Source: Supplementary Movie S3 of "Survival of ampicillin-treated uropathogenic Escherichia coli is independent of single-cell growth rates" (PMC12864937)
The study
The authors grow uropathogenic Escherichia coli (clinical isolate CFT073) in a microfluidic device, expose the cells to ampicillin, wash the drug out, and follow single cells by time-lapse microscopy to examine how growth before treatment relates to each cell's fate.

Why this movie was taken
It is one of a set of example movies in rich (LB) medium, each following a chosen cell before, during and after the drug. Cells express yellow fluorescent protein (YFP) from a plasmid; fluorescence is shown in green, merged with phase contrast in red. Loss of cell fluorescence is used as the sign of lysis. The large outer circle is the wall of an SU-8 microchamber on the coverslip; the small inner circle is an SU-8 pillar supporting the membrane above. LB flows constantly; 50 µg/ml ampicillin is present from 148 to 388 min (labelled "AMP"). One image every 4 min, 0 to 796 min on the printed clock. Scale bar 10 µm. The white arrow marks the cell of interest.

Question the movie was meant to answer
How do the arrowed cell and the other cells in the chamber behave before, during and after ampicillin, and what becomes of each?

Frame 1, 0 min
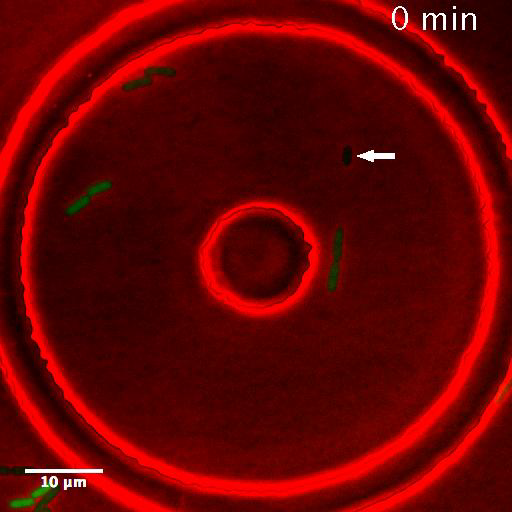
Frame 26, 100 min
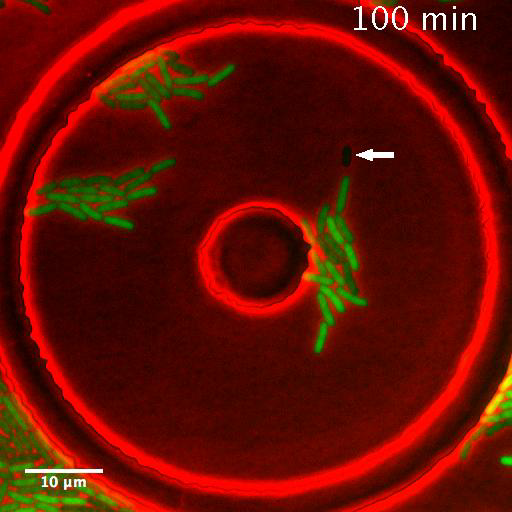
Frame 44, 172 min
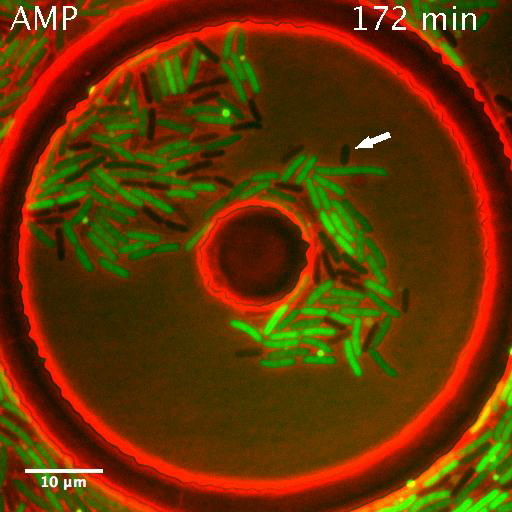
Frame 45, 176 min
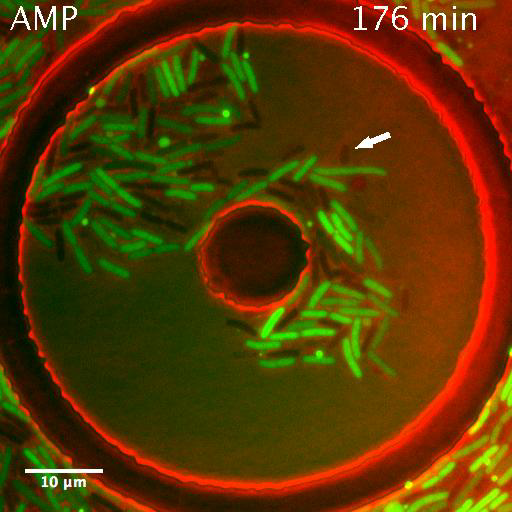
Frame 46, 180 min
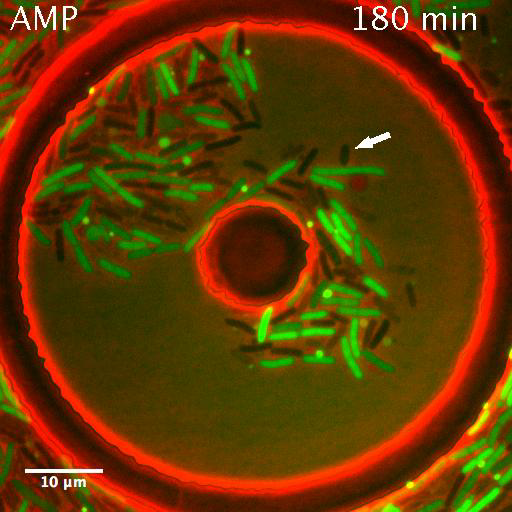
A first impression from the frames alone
A cell that was arrested and almost YFP-free before ampicillin survives, wakes hours after washout and founds the chamber's only new lineage. Seen: the cell stays about 2.5 µm long from 0 min through 388 min of the experiment, while the three growing founder lineages all lose their YFP. It then glows, elongates, divides by 684 min and gives about 20 cells by 792 min at a normal doubling time. Inference: it was already dormant, and its descendants' fast growth means the arrest was reversible and not an inherited defect. This fits persistence through pre-existing non-growth. It is one cell, so it shows a possible route and not a rule.

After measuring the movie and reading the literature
Already-resting bacterium survives ampicillin and founds new colony
One bacterium that had stopped growing before ampicillin arrived outlived all its growing neighbours in the chamber, switched its fluorescent protein back on after the drug left, and then grew into a normal colony, which is what the paper says this movie shows.

What could not be tested comes first. The revived lineage is not re-exposed in this movie, raw images were not available, and one cell cannot show that its arrest protected it. The paper's counts speak against non-growth as a rule: 4 of 24 LB survivors were non-growing, while 12 of 16 non-growing and 17 of 17 slow cells died or did not recover.

The observation itself holds for this one cell. Along its axis in phase it measures 2.3-2.5 µm before the drug, with a fitted doubling time of thousands of minutes. It reads 2.6-3.0 µm until about 570 min, so there may be slight enlargement, mixed with focus change and a neighbour touching its pole. It is followed across the stage jumps. The same measure easily sees its later elongation.

'Almost YFP-free' needs correcting: green is weak but present before the drug. When the medium glows from about 170 min, the cell looks dark. Measured the same way as 24-37 other dark bodies, its green contrast is unremarkable but its phase contrast is among the highest, with 0-4 bodies as dark. Fluorescence loss alone could mislead; regrowth settles it. An earlier comparison with one ghost was not like for like and is withdrawn.

Waking has an order. Green exceeds baseline from 480 min, 92 min after washout; length from 612 min. Total YFP doubles in about 32 min. Green is the more sensitive readout, and the paper's matched trace creeps up slightly before 600 min, so this is not proof of synthesis without growth. Division comes near 684 min, and about 20 cells by 792 min give about 30 min per doubling, though colony area gives 37.

Among five other movies, S8 shows one more non-growing survivor, S4 a non-growing cell that loses its YFP, and S5 the lysis of re-exposed progeny of a growing survivor; S9 was unresolvable.

Interpretation: pre-existing, reversible arrest is seen; protection by arrest is inferred. Plotted counts give 4/16 against 20/342 (p=0.016), but 4/33 with slow growers (p=0.15), from possibly subsampled data. Inoculation from an overnight culture after some 4-5 doublings leaves stationary carry-over possible.

The source reports this in the S3 legend and text and very probably plots this cell in Fig. 2a. Fig. S2 could not be opened as an image. An eLife 2025 paper shows the same sequence in a lab strain. The result is true and already published.

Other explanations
1. Survival unrelated to arrest (the authors' reading that growth state does not decide fate). One cell cannot exclude it; about 40-45%, the complement of the causal reading.
2. Resistant mutant: not tested in this lineage on screen. The paper says progeny of all survivors lysed on second exposure, and S5 shows this for the progeny of a growing survivor. Below 3%.
3. Very slow growth rather than arrest: ~10-15% length gain, and the Fig. 2a trace that I match to this cell creeps from ~2.8 to ~3.5 µm². The paper still classes it as non-growing; a very slow creep about 15-20%.
4. Another cell took its place: kymograph and frame-by-frame views show continuity. About 1%.
5. Origin: a carried-over lagging cell versus spontaneous arrest. Methods: overnight culture diluted to A600 0.005 and grown to 0.1, about 4-5 doublings, so stationary-phase carry-over is possible, and low YFP does not decide it. Movie begins with the cell already arrested; cannot tell, perhaps 60:40 for carry-over.

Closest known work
PMC12864937 (source, opened): same cell, same claim; the order of YFP return and elongation is not described in what I read. PMC12074638 (eLife 2025, opened in passages): E. coli MF1, a non-growing cell showed no growth or division before or during ampicillin and restarted after removal (Fig. 2E-H, Video 2). Same sequence; differs in lab strain and 200 µg/ml. PMC7346475 (opened in passages): ampicillin persisters resuscitate with a normal doubling time; flow cytometry, no single-cell history before drug. PMC4822139 (opened in passages): cells leaving stationary phase become GFP-positive first and dilute a second marker later; inducible reporter, no antibiotic survivor tracked. Left as new: only the YFP-before-length timing in one ampicillin survivor.

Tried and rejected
Automatic blob tracking merged the cell with its neighbour from 112 to ~236 min; replaced by anchored axis profiles (first version crashed). Registration in a check overestimated drift. Comparison with a single hand-picked ghost used a different measure for the two and is withdrawn; a first population version missed the survivor in five of eight frames; a check replaces both. Founder doubling from thresholded area is confounded by brightening, so the paper's value is used. The five-movie limit was used; S9 could not be resolved.

